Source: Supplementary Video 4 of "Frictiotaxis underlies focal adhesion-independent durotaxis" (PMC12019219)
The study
The authors make agarose microchannels of tuneable stiffness, bonded to glass coated with PLL-g-PEG to minimise friction with the glass. They use them to ask whether and how confined cells that lack focal adhesions respond to the mechanical properties of their surroundings. The cells are a non-adherent subline of Walker 256 carcinosarcoma, whose diameter when polarised closely matches the channel size (about 10 x 10 µm), so they are confined but not compressed.

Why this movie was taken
It compares cells in channels of different stiffness, set by agarose concentration. Five greyscale strips are stacked, labelled from top to bottom 833, 414, 93, 17 and 10 kPa; the 93 kPa strip is taller than the others. Channels run horizontally. No fluorescent marker is mentioned for this movie, and the imaging mode is not stated. Stated movie length 110 min; the file has about 111 distinct frames, so probably about 1 min apart. No clock or scale bar is visible in the first and last frames.

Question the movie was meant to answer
Does the stiffness of the channel affect how Walker cells migrate, and if so how?

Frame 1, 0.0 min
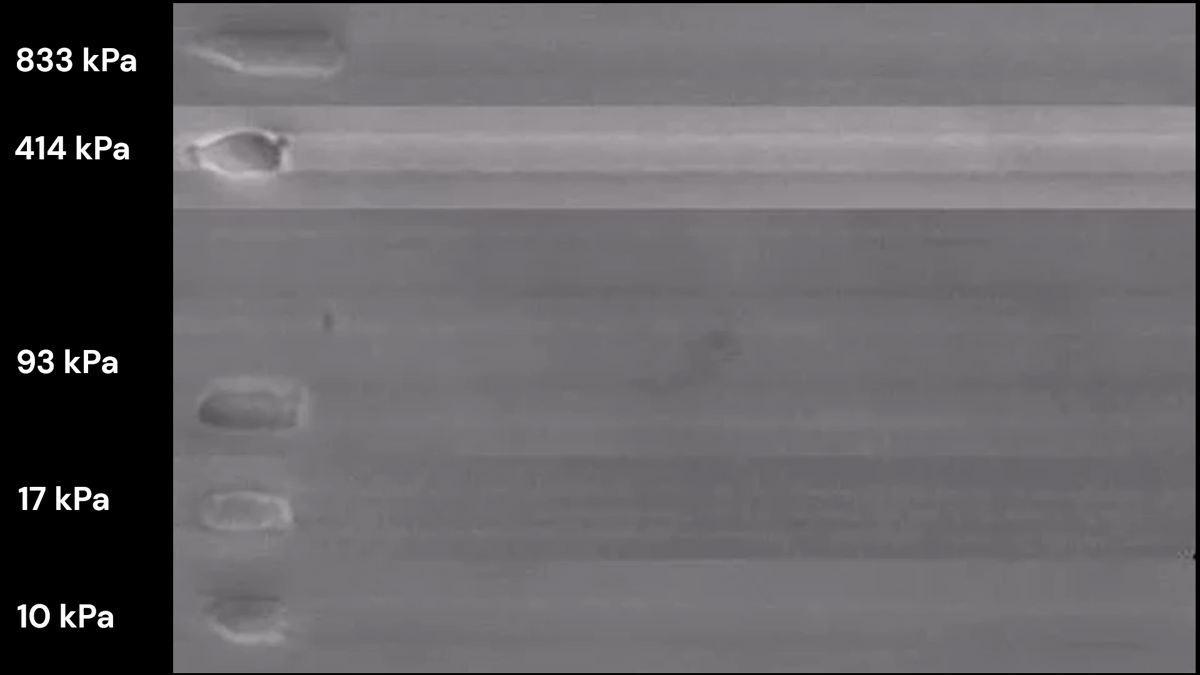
Each strip holds one Walker 256 carcinosarcoma cell in an agarose channel about as wide as its polarised body, so the cell touches the walls without being squeezed. This subline builds no focal adhesions, and the PLL-g-PEG glass offers little grip. In earlier work on these cells, myosin II contracts the cortex toward the rear, driving a rearward flow of cortical actin beneath a rounded, bleb-like front. Non-specific friction between that moving surface and the walls turns the flow into forward motion.

Adherent cells commonly read stiffness by pulling on integrin-based adhesions. The experiment asks whether a cell lacking them still responds to walls spanning 10 to 833 kPa, perhaps through friction, wall deformation or cortical tension; these routes are my guesses.

At the start, all five cells sit near the same end of their channels, with open channel ahead, giving a common start line. The 833 and 414 kPa cells look already polarised, each tapering toward the near end and blunter toward the open channel, which suggests a narrow rear and a leading front. The 93 and 17 kPa cells are more evenly capsule-shaped, and the 10 kPa cell is short and faintly outlined. One cell per stiffness cannot link shape to stiffness, and no movement can be judged yet.

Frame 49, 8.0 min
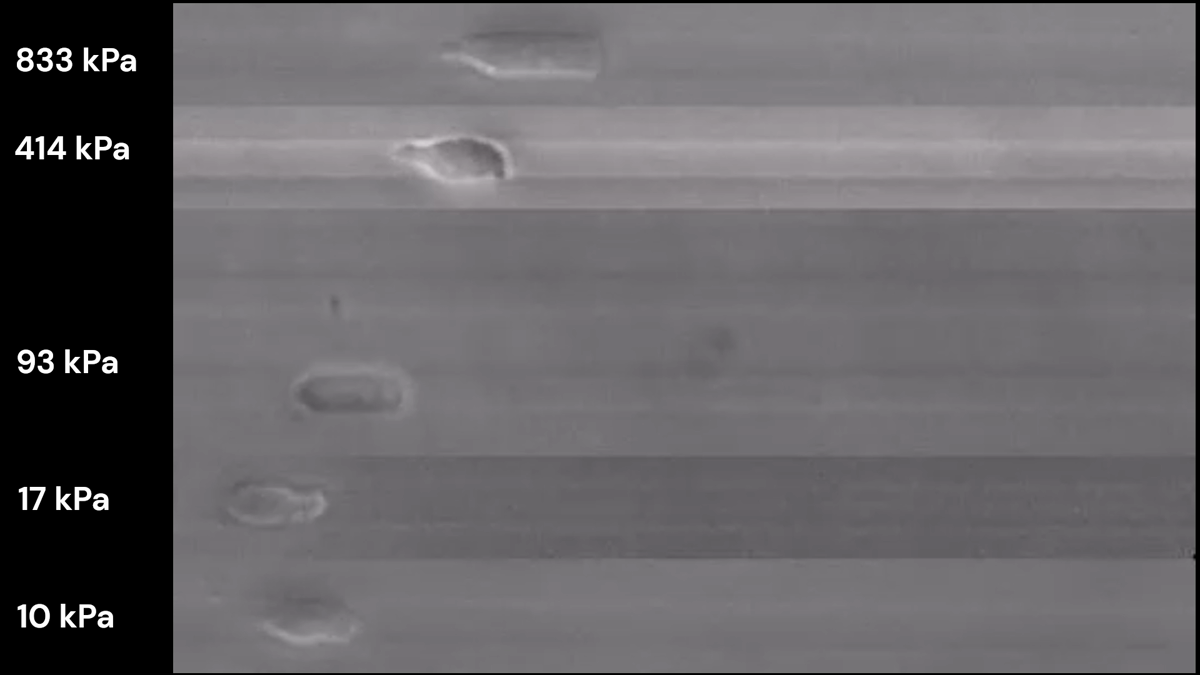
All five cells migrate toward the open channel, and those in stiffer channels go farther. Over these 8 minutes the 833 kPa cell covers the most ground, then the 414 kPa cell (about two of its body lengths). The 93 kPa cell advances roughly one body length and the softest two less. The order is not strict: the 10 kPa cell outpaces the 17 kPa cell, which could be variation between single cells.

The 833 and 414 kPa cells lead with their broad ends and trail their tapers, supporting the polarity inferred earlier. Each cell's front and rear advance nearly together, consistent with continuous cortical flow rather than stepwise extension and retraction. The 414 kPa front briefly skews into a point along one wall, then broadens, while the cell keeps moving.

The 17 kPa cell still reshapes its narrow front while its body creeps, so a failure to protrude seems unlikely. Perhaps soft walls give its cortex poorer traction, or cortical flow is slower; neither is visible here.

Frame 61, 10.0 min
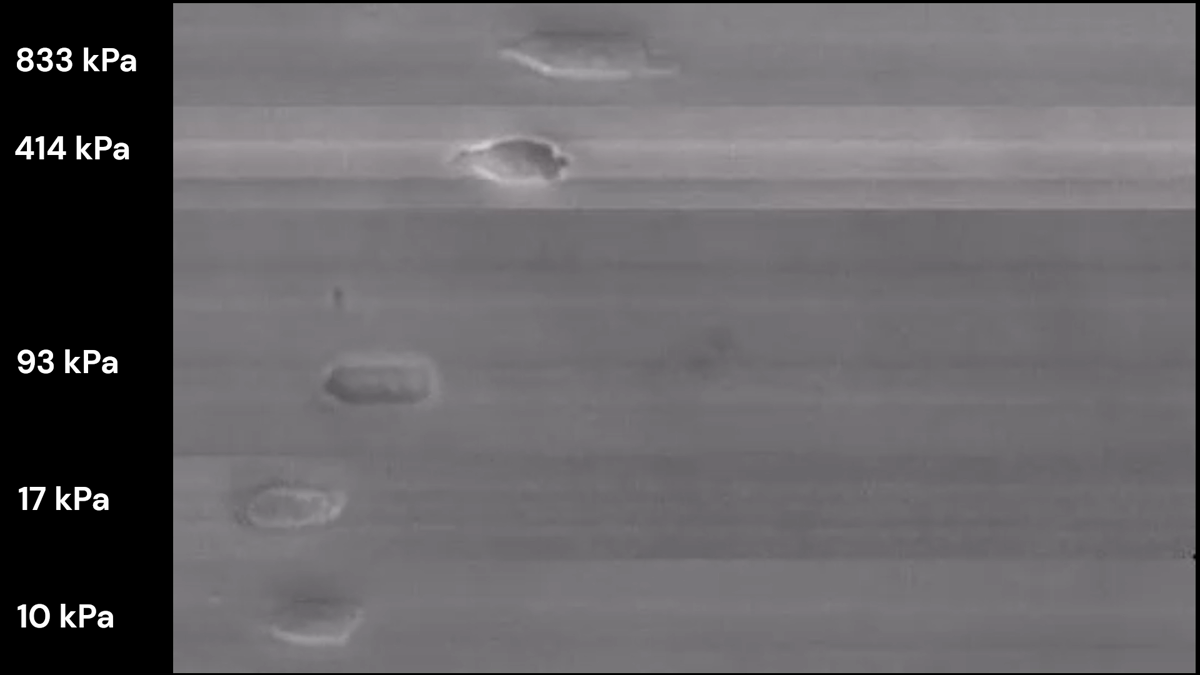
All five cells keep migrating in the same direction, and stiffness still broadly sorts their speed. The 833 and 414 kPa cells cover equal distances in 2 minutes, about half a body length for the 414 kPa cell but only a third for the longer 833 kPa cell. The 93 kPa cell moves about half as far, and the 17 kPa cell less again. The 10 kPa cell barely advances. The 17 kPa cell now outpaces it, reversing their earlier order and favouring cell-to-cell or moment-to-moment fluctuation as the reason.

The fronts of the two fastest cells remodel without a visible stall. The 833 kPa cell first leads along one wall, then extends a narrow process along the other, while the 414 kPa front forms small rounded knobs, probably blebs where pressure pushes out weakly supported membrane. By contrast, the 93 kPa cell advances with a smooth, nearly constant capsule shape. Protrusion shape therefore need not set speed; wall traction or cortical flow might, though neither is visible here.

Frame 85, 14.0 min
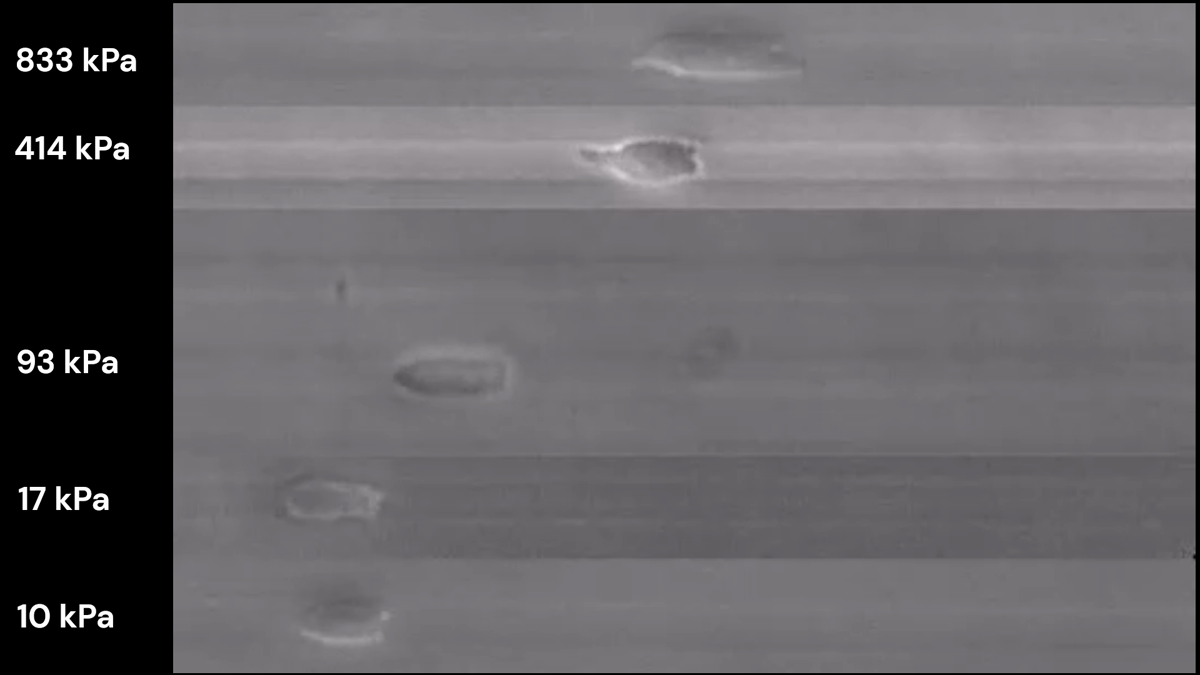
The five cells' speeds now follow wall stiffness, except that the two in the stiffest channels tie, and each keeps a fairly steady pace. Over 4 minutes the 833 and 414 kPa cells advance equal distances (just over one body length for the 414 kPa cell), the 93 kPa cell a little over half that, the 17 kPa cell less than a third and the 10 kPa cell slightly less again. Speed thus falls only about four- to fivefold across an 80-fold stiffness range, and the tie at the top hints at a plateau, though with one cell each.

The 414 kPa cell's small frontal knobs, probably blebs, switch from one wall side to the other and back without deflecting it, while its rear is drawn into a narrow tail, consistent with contraction there. The 93 kPa cell now tapers more clearly behind a blunt front. The 17 kPa cell's narrow front broadens, yet its body stays slow, again suggesting that force transmission or cortical flow, rather than protrusion alone, limits speed.

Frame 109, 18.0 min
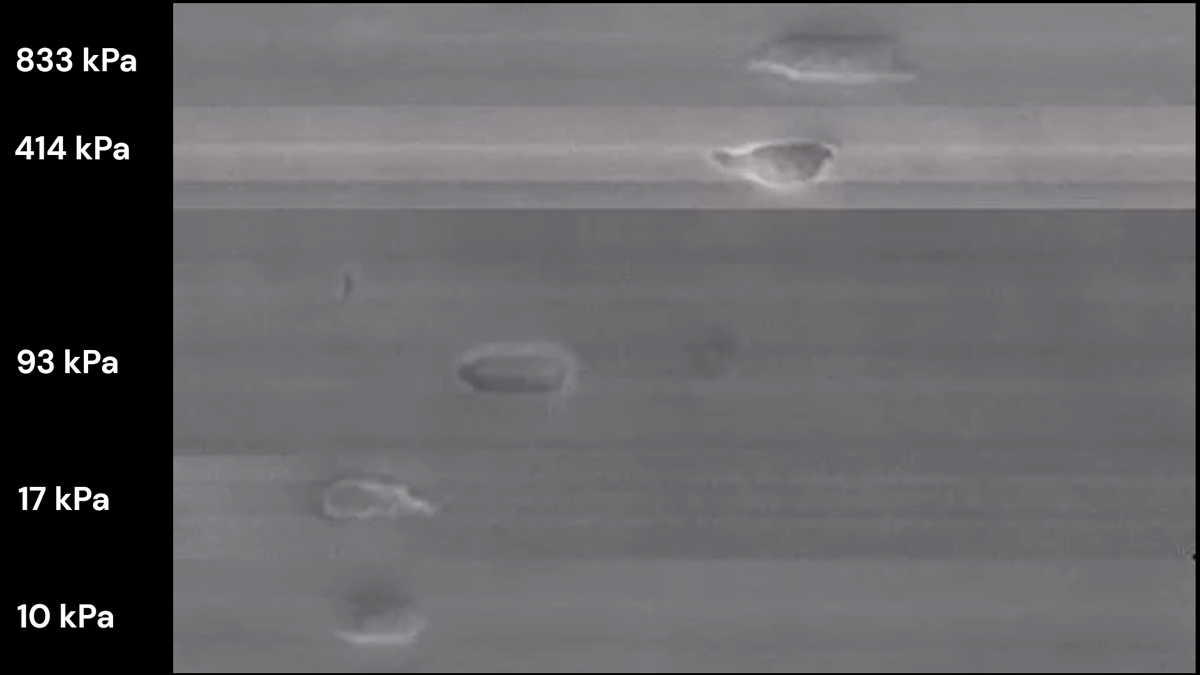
The two cells in the stiffest channels still migrate at much the same speed, strengthening the idea of a plateau. The 414 kPa cell advances slightly farther than the 833 kPa cell over 4 minutes. The 93 kPa cell covers about half that distance, and the 17 and 10 kPa cells roughly a third or less, so the gain with stiffness lies mainly between about 17 and 414 kPa, with one cell each.

The 414 kPa cell carries its narrow tail forward at nearly constant length. A rear stuck to the wall should stretch and snap back, so this fits weak, slipping contact and probably sustained rear contraction. Its front changes from several knobs to a single point along one wall without slowing.

The 17 kPa cell pushes out a narrow, pointed front, but its broad rear lags slightly and the cell lengthens. Protrusion is again active in a slow cell, so soft walls probably limit traction or cortical flow instead.

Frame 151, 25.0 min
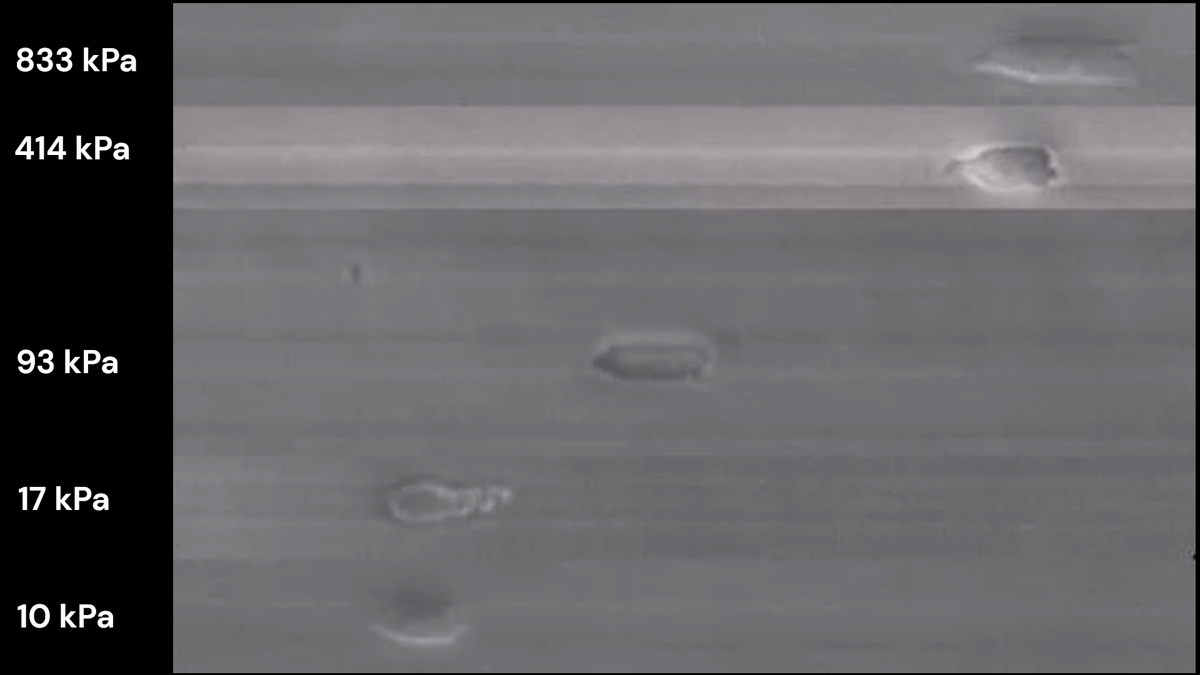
The 833 and 414 kPa cells migrate equally far, nearly two body lengths in 7 minutes, so a speed plateau now looks likely for these two. The 93 kPa cell covers about 60% of that distance, the 17 kPa cell about 30% and the 10 kPa cell less than 20%. This revises my view that the gain begins near 17 kPa: speed here rises across the soft end too, though with one cell each.

The 17 kPa cell now has a neck between its broad body and a narrow front, which first carries a rounded knob and later several, probably successive blebs. A front this narrow probably touches little wall, so its cortical flow there would transmit little force. That could slow the cell independently of stiffness.

The 414 kPa cell's tail thins and shortens slightly as its frontal knobs come and go, without visible recoil or stalling. This again fits sustained rear contraction with slipping contact.

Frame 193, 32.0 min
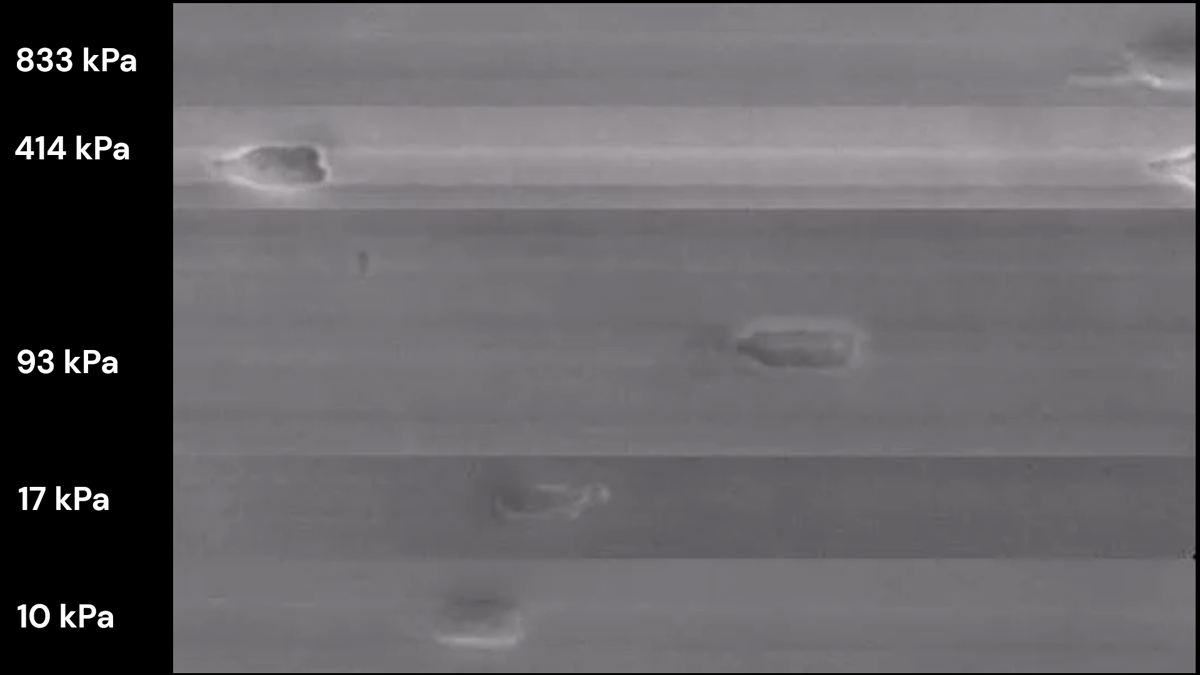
A second cell enters the 414 kPa channel near 27 minutes and migrates at about four-fifths of the leader's speed, with the same tapered rear and knobbed front. This is the first repeat at any stiffness, and it supports fast migration in stiff walls, though sharing a channel makes the two cells less independent.

The 833 kPa cell's rear slows after about 28 minutes and ends with a thin process trailing along one wall. Its front has left view, so rear drag and stretching cannot be told from true slowing, and my plateau rests on less.

The 17 kPa cell at first shortens as its rear catches up with its barely advancing, necked front, probably by rear contraction, so protrusion may sometimes limit this cell, contrary to my earlier view. The 93 kPa cell stays smooth and intermediate; the 10 kPa cell creeps, then quickens after about 29 minutes.

In the last minute only the 17 kPa cell jumps ahead, by about half its length, while the others take ordinary steps. Its channel changes focus and contrast at the same moment, so this is probably a break in that recording rather than a burst of migration.

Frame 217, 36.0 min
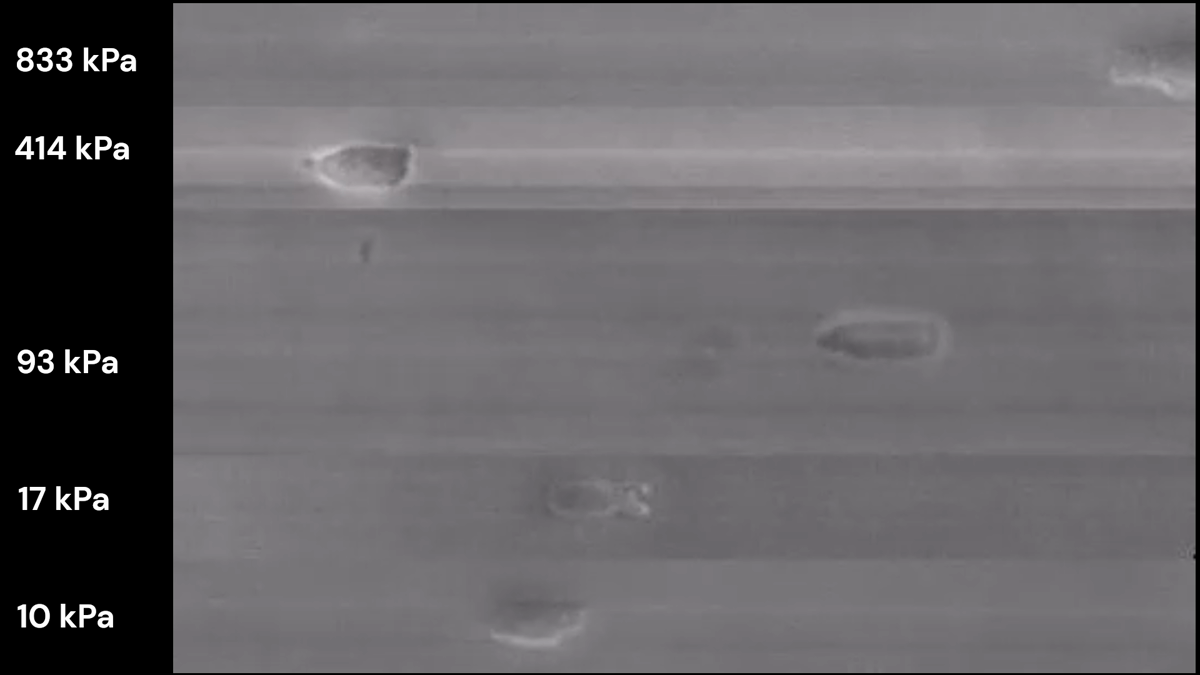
Speed no longer sorts with stiffness over these 4 minutes. The 93 kPa cell travels as far as the second 414 kPa cell (about four-fifths of the latter's length), and the 10 kPa cell covers some 65% of that, slightly outpacing the 17 kPa cell. The 10 kPa cell's gain is spread over several ordinary-looking steps, not one jump, so it is probably real fluctuation; stiffness seems to bias speed rather than fix it, and my graded ranking rests on variable single cells.

The 10 kPa cell's front moves somewhat farther than its rear, lengthening the cell by about a tenth, but both ends travel. Soft walls can therefore support efficient movement, perhaps when cortical flow strengthens or wall contact improves. The 17 kPa cell's rear gains slightly on its front, which forms several knobs, probably blebs, again suggesting contraction outpaces protrusion.

The 833 kPa cell draws in its trailing process by 34 minutes, then its knobbed rear stalls. This could be a pause or lost polarity; its front is out of view.

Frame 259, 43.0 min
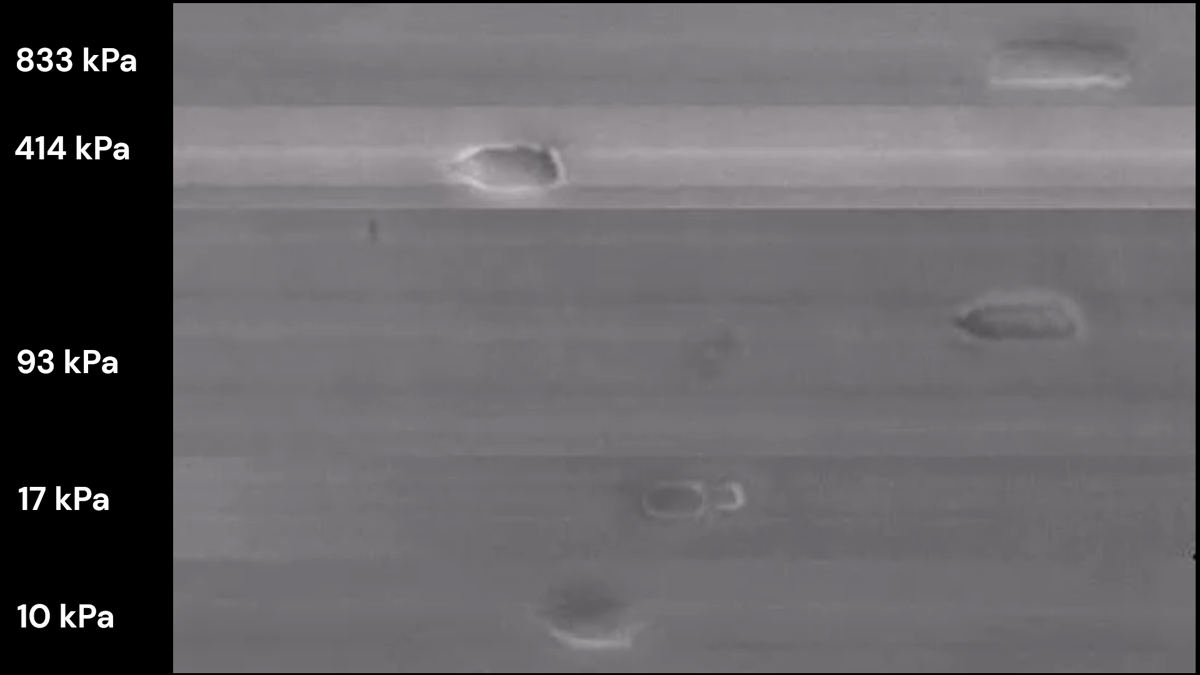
The 833 kPa cell reverses polarity. Its former rear bulges with knobs, probably blebs, and leads the cell back along the channel until the whole capsule-shaped cell is visible by about 42 minutes. This makes a polarity switch more likely than the pause I allowed for earlier, assuming it is the same cell. Contractile myosin and cortical flow have probably reorganised toward the opposite end. In another movie of Walker cells in agarose channels, reversals are frequent, both beside other cells and in open channel. The trigger here is out of view, so I would not credit stiffness.

The other cells keep their direction, and speed again follows stiffness loosely. The 93 kPa cell nearly matches the 414 kPa cell (about 1.3 of the latter's body lengths), the 17 kPa cell covers about 65% of that distance and the 10 kPa cell about 40%, so its faster spell was transient.

The 17 kPa cell's knobs give way to one rounded front beyond a tight neck, and its front and rear advance together.

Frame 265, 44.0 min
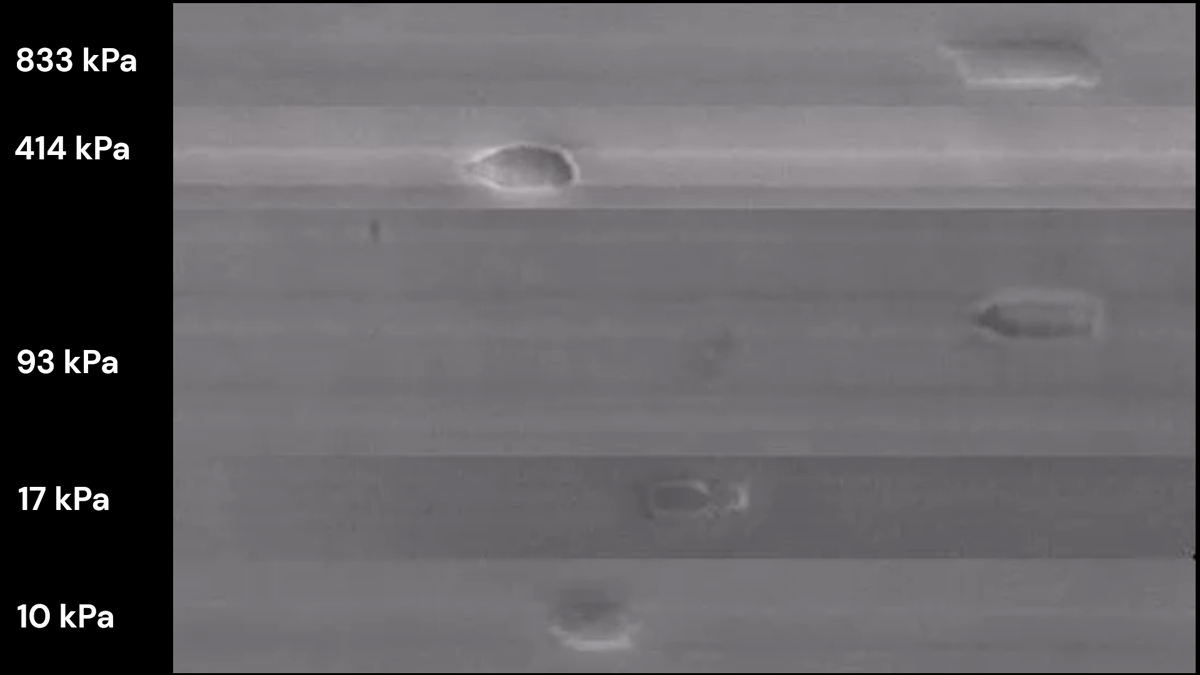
The reversed 833 kPa cell migrates at full pace, so its propulsion appears to have recovered with the new polarity. In one minute it covers roughly a quarter of its length, close to its earlier outbound speed and about twice as far as the 93 and 414 kPa cells. Its new front extends a point along one wall and outruns the rear slightly, lengthening the cell. Cortical flow has probably re-established itself in the opposite direction, and the similar pace both ways argues against a directional bias in this channel.

The 93 kPa cell slightly outpaces the 414 kPa cell, whose knobbed front rounds off without a stall. The 17 and 10 kPa cells only creep, so the stiff-versus-soft contrast holds while the order within each group does not.

The 17 kPa cell's neck looks less sharply pinched, perhaps as cytoplasm moves into the front, but a simultaneous background shift makes this uncertain.

